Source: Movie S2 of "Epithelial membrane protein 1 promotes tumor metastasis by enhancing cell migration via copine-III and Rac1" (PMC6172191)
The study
The authors study EMP1, a cell surface protein with four transmembrane domains, in human prostate cancer LNCaP cells and other cancer lines. They made LNCaP clones stably expressing FLAG-tagged EMP1 and compared clone #2 (very faint FLAG-EMP1) with clone #17 (high FLAG-EMP1).

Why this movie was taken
It is the clone #17 (high FLAG-EMP1) half of a collective cell migration assay; Movie S1 shows clone #2 under the same procedure. Confluent cells were kept in serum-free medium overnight, the layer was scratched with a needle, and the medium was changed to DMEM with 10% fetal bovine serum just after scratching. Single greyscale panel, transmitted light microscopy, no fluorescent marker. Time-lapse for 12 h from just after the scratch; 181 frames, so about 4 min apart if evenly spaced over the 12 h (interval not stated). No clock or scale bar in the frames shown.

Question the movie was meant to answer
How do cells of this clone behave at the edge of the scratched layer over 12 h, and does the position of the edge change?

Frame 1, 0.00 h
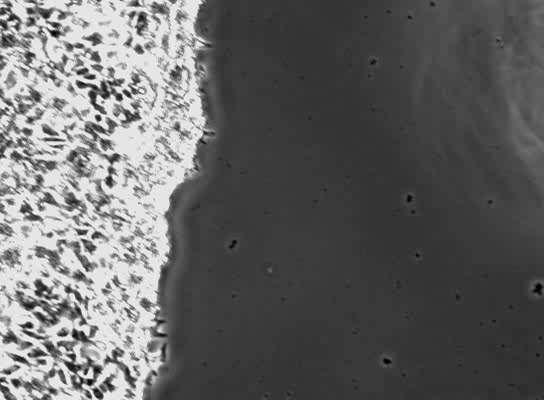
The LNCaP cells form a crowded epithelial sheet, held together by cell-cell junctions and gripping the dish through adhesions that, in this line, are fairly weak; they bind collagen I less strongly than PC3 prostate cancer cells do (PMC3589411). Scratching removes neighbours on one side, giving the border cells a free edge. In other epithelia, such cells polarise toward the space, push out actin-driven lamellipodia, pull on new adhesions and draw followers along through their junctions. EMP1, a four-transmembrane surface protein, is abundant in this clone. The assay asks how that state goes with edge behaviour once serum returns growth factors and adhesive proteins to starved cells. Any effect of EMP1 itself can be judged only against clone #2.

At this moment the sheet is freshly wounded and has not visibly begun to respond. Its cells are tightly packed behind an abrupt, stepped border, and the cleared substrate holds only small scattered specks, probably debris or cell remnants. A few border cells, mostly at the recessed end, already hold short processes with small concave arcs between them. They may be cells stretched or partly torn by the needle, retraction fibres, or footholds that survived the scratch; one moment cannot tell these apart. No broad lamellipodia or leader cells are evident, although the saturated contrast hides most cell boundaries, and the pale band beside the edge is probably an optical halo rather than spread cytoplasm.

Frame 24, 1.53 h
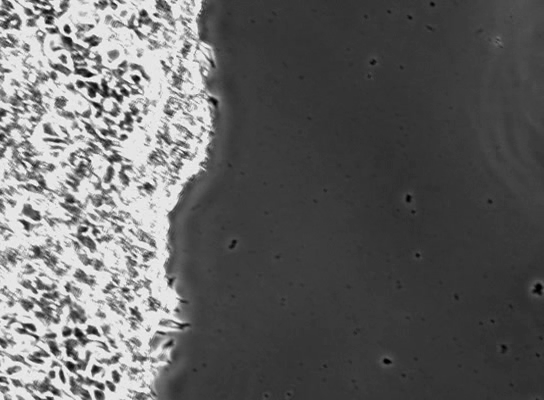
The border cells have begun to move into the free space, but not equally along the edge. Cells at the recessed end of the margin push out pointed, tapering processes that lengthen progressively, growing from short processes already there at wounding, which shows that these belong to living, extending cells. The sheet beside them creeps forward, the more advanced stretch bulges slightly, and the concave step between them hardly moves. Specks stuck to the substrate keep their places, so this is real displacement rather than stage drift.

The edge as a whole starts without a measurable delay: it moves at about 1% of the field width per hour from the first half hour. Its cells therefore need no long preparation, which suggests that much of the motile machinery was ready when the neighbours were lost. The lengthening processes fit active protrusion, probably actin-driven extension and new adhesion as serum restores growth factors and matrix proteins; passive spreading of a crowded sheet could add to the prompt early advance. The border stays continuous and no cell has broken away, suggesting that junctions hold, though individual contacts cannot be resolved.

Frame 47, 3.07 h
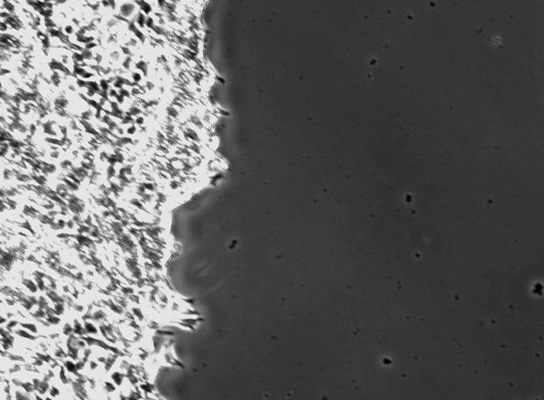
The sheet is now advancing through a few local outposts rather than as an even front. Where several pointed processes project side by side near the recessed end, cell material fills in around and behind them, making a broad wedge by 3 h whose tips reach slightly farther out. The corner of the more advanced stretch also sharpens from about 2.5 h, and new short spikes appear along that stretch as it creeps forward. Between these outposts the border hardly moves, so the margin becomes scalloped.

This pattern suggests that border cells with firmer footholds act like leaders and bring neighbours along, although followers cannot be traced individually. The smooth concave arcs could be margins under tension between anchored points, as contractile actin cables produce in other epithelia, or simply cells that have not yet started protruding. The margin remains continuous and no cell has separated, which still favours collective movement. Net gain is small against the open space.

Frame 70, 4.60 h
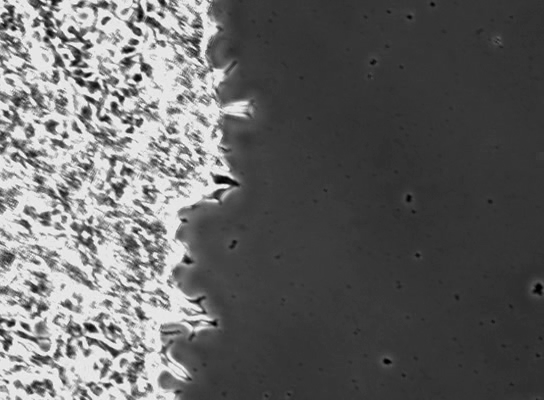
Border cells are now sending whole cell bodies, not just processes, into the space, and more of the margin has joined in. On the advanced stretch, one spike lengthens steadily from about 3.3 h. By 4.6 h it is an elongated, bright, probably thick cell with a splayed front and a narrow rear still touching the sheet. It looks like a leader gripping ahead and stretching its rear contact, though whether a junction persists there cannot be resolved. The corner extends a pointed tip, and the older wedge reaches farther as its tips branch and narrow.

The formerly quiet concave step gains a small triangular protrusion by about 3.9 h and creeps forward. A protrusion arising within that arc suggests its cells were mainly slow to start, although tension there is not excluded. New curved margins between footholds still fit a sheet pulled between anchored points. No cell has clearly detached, and the bulk front advances far less than its leaders.

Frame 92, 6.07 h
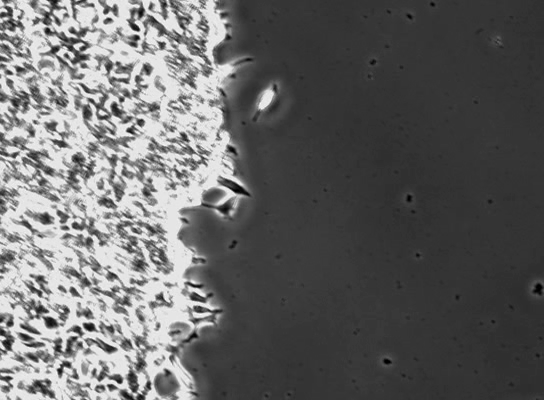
The elongated cell I took for a leader has now broken away from the sheet. Its front fans into two footholds by about 5.1 h while its rear thins to a tether, which is gone by 5.6 h. The body then shortens and brightens, as expected if stretched cytoplasm recoils and thickens. By 6.07 h it has elongated again at a steep angle to its original path, probably repolarising without a neighbour to orient it. Traction at the front probably outmatched the rear junction, though rear de-adhesion or junction disassembly could do the same. It drew no visible row of followers out, so "leader" was too strong for this cell.

Elsewhere contact mostly persists. At the corner, two cells reach farther out and a gap opens behind them, yet thin processes still link them to the sheet. Short processes multiply between the concave step and the older wedge, whose tips gain little. The main border creeps forward slightly, so migration remains largely collective, with one clear escape.

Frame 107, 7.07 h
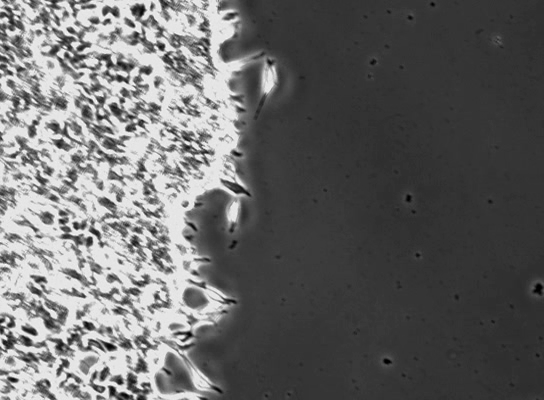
The border cells are pulling harder on their neighbours, and contacts behind the front are giving way while the sheet keeps advancing. The lower corner cell stays tethered to the recessed margin until about 6.7 h. By 6.9 h that tether is gone and the cell has shortened into a compact, bright body, as expected when tension is released. It may still touch the upper corner cell, so this is a lost rear contact rather than a proven second escape.

Gaps also open or widen behind the older wedge and the outpost nearest the recessed end as their tips reach outward. Thin strands still bridge them, suggesting that adhesion at the tips outpaces the followers.

The escaped cell stretches along the margin instead of heading into open space, its rear end trailing. A lengthening process from the sheet now nearly meets its front; whether they touch or rejoin is unclear. Nearby, many short protrusions appear and that stretch creeps forward together, so collective advance continues alongside local loosening.

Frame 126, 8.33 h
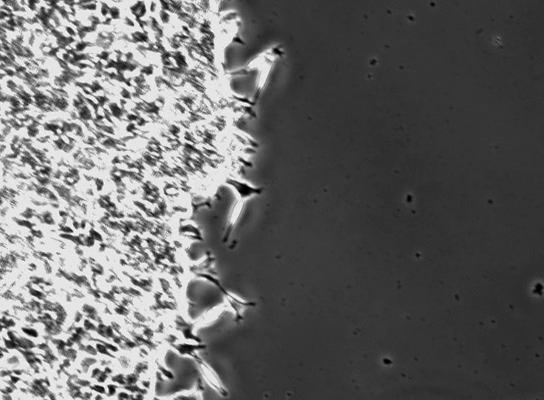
The sheet is now catching up with its escaped cell, so the "clear escape" looks temporary. The neighbouring process that was reaching toward it fans out at its tip by about 7.7 h. By 8.1 h the two cells appear to meet, and their shared apex then pushes outward while other border cells reach the escaped cell's trailing end. Overlap without a true junction remains possible, but renewed adhesion would fit. The reaching cell's body has moved out too, leaving a thin strand to the sheet.

At the corner, the lower cell re-elongates from its compact shape while its upper end stays against its neighbour, which is still attached to the sheet; this argues against a second escape. The older wedge's tip forks by 7.7 h and moves outward as the gap behind it widens, still bridged on both sides, probably under traction.

Branched protrusions multiply in the concave step, and the advanced stretch moves forward together. The front is therefore a loosened but connected network, still far from crossing the space.

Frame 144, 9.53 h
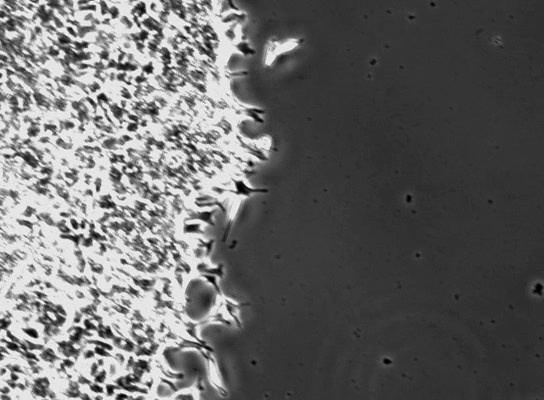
The two cells that met at about 8.1 h stay together, but the sheet does not hold them: instead of being recaptured, the escaped cell leaves again, apparently with its neighbour. The two align into one elongated body by about 8.7 h, and its outer end pushes outward. The thin strand to the sheet breaks between 9.1 and 9.3 h, leaving a stub on the margin, and the trailing contact goes by 9.5 h. The body then shortens into a bright, two-lobed form, consistent with recoil of two cells still adhering, though their boundary is unresolved. Frontal traction probably outlasted the rear contacts.

On the advanced stretch, a round, bright swelling appears at about 9.0 h and shifts outward until it projects past the margin by 9.5 h, with slender processes still lying beside it. A cell rounding for mitosis, a cell losing its adhesion, or a large bleb pushed out by cortical contraction could each explain it.

Elsewhere followers catch up. Cells in the concave step extend toward the lower corner cell, narrowing the gap behind it, while the corner's tips barely advance. The older wedge draws its tips back slightly and stays connected, so most of the front still moves collectively.

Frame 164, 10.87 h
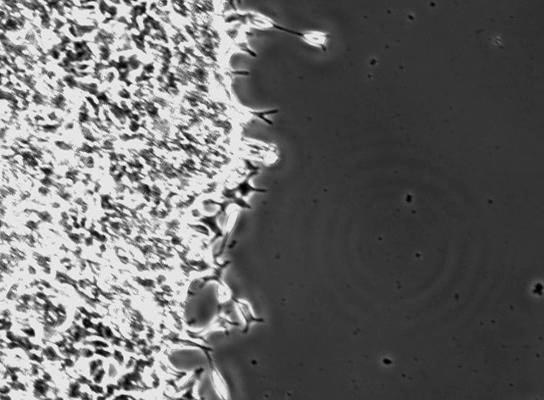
The escaped pair is pulling itself apart, and one partner is returning to the sheet. The compact two-lobed body resolves into two bright bodies by 10.0 h. The outer one moves into open space while the inner one points a process toward the margin, where it meets a border cell's process at about 10.2 h; the inner cell then stretches along this link and its body lies close against the margin by about 10.7 h. A lengthening thin process still joins the two partners, so both are probably gripping and pulling in opposite directions across a surviving adhesion. Cell division could also leave a bridge, but the earlier meeting of two cells favours separating neighbours. The outer cell is thus again connected to the sheet, if only by a thread.

The round swelling on the advanced stretch draws in by about 10.3 h, uncovering a slender process, then bulges on one flank, swings to the other and back within 4 to 16 minutes. It leaves no lasting round cell or resolvable daughters, which argues against mitosis. Such restless bulging better fits blebs or a poorly attached cell end driven by cortical contraction; blebs elsewhere inflate by actomyosin contraction within tens of seconds (PMC9337749), faster than these frames can follow.

Cell bodies in the older wedge follow its tips outward, reversing the earlier retraction, and followers in the concave step fill in around the lower corner cell. The bulk margin between outposts barely moves.

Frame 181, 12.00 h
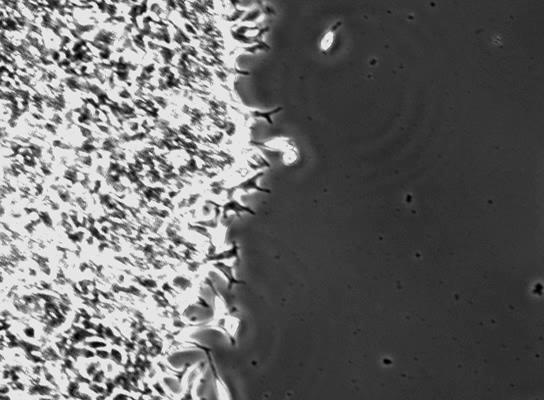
The last thread between the separating pair has failed, leaving one cell isolated and its partner back in the sheet. The strand is gone by 11.07 h and both cells round up, as expected when tension is released. The inner one is then absorbed among protruding border cells. The outer one stays compact until about 11.8 h, when it starts to extend a short process, probably beginning to repolarise.

The older wedge's forked tips converge into one long process by 11.3 h, which retracts abruptly after 11.8 h, probably because its front adhesion slipped under the cell's own contraction. The follower behind it narrows the gap.

In the concave step, the lower corner cell shortens while neighbours send out branched protrusions from 11.4 h and cover a substrate speck that had lain in open space, so the step is largely filled. The swelling on the advanced stretch keeps bulging, drawing in and switching flanks, and from about 11.5 h sits at the end of a cell that stretches out on a narrowing stalk. Contractile blebbing in a cell with a poor foothold fits this better than division, since no daughters have formed.

Over 12 h the edge has moved forward unevenly and mostly as a connected sheet, leaving most of the space open. EMP1's contribution cannot be read from this clone alone.

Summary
Scratching gives border cells of the LNCaP sheet a free edge, and returning serum probably supports protrusion, adhesion and traction; junctions transmit pull to followers. The edge was abrupt at 0 h and advanced without measurable delay. By 1.5 h some border cells extended pointed processes, and by 3 h these formed local outposts with the margin lagging between them. More cells joined by 4.6 h, one reaching far out. Its rear tether was gone by 5.6 h, and by 7 h gaps had opened behind several footholds, bridged by thin strands. The escaped cell apparently met a neighbour near 8.1 h and left with it by 9.5 h. The two pulled apart from 10 h and lost their last thread by 11.07 h; one partner, which one cannot be told, returned to the sheet from about 10.2 h and the other remained alone at 12 h. Followers meanwhile largely filled the concave step. Front adhesion and rear contact seem to compete, so the sheet advanced as a loosened but mostly connected network.

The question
Yes, the edge position changes. Against specks fixed to the substrate, the main border advances by 11 to 12% of the field's width, about 1% per hour, with tips farther out; compare 0, 3.07, 7.07 and 12 h. The border cells protrude, stretch, retract and sometimes lose and regain contact, while most stay connected (7.07 and 9.53 h) and one ends isolated (12 h). Most of the visible space stays open, and the opposite edge is out of view. In the companion clone #2 movie the edge draws back by about 1.5% of the field and returns, with no net gain beyond 1%, few processes before about 9 h and no cell seen leaving. High FLAG-EMP1 thus goes with advance here. In other work, EMP1 overexpression increased LNCaP migration, and signalling through copine-III, Src, Vav2 and Rac1 was proposed (PMC6893843). One field of one clone each, without a scale, cannot show that EMP1 is the cause; further clones, replicates and knockdown are needed.

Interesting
First, border cells leave and rejoin. Junctions may be weak enough to break under traction yet able to re-form. I am confident of the detachments, moderately of the 8.1 h meeting, and unsure about junctions. Labelled E-cadherin with membrane and nuclear markers would test this and exclude division.

Second, border cells advance mainly with narrow, often branched processes, without obvious broad lamellipodia, though saturated contrast could hide thin ones; that is notable if Rac1, which usually drives lamellipodia, is active. One border cell also bulges and swings a round swelling from 9.0 h, probably by contractile blebbing. Few, focal adhesions could explain both. I am moderately confident; LifeAct and paxillin imaging, with Rac, Arp2/3, formin or ROCK inhibition, would test it.

Third, the concave step starts late but largely fills, partly evening out the border's original offset. Tension across the arc, neighbours spreading in or delayed protrusion could each explain it. I am confident of the filling and unsure of the cause. Scratches of defined shape, myosin imaging, laser cuts and blebbistatin, with nuclear tracking, would separate these.

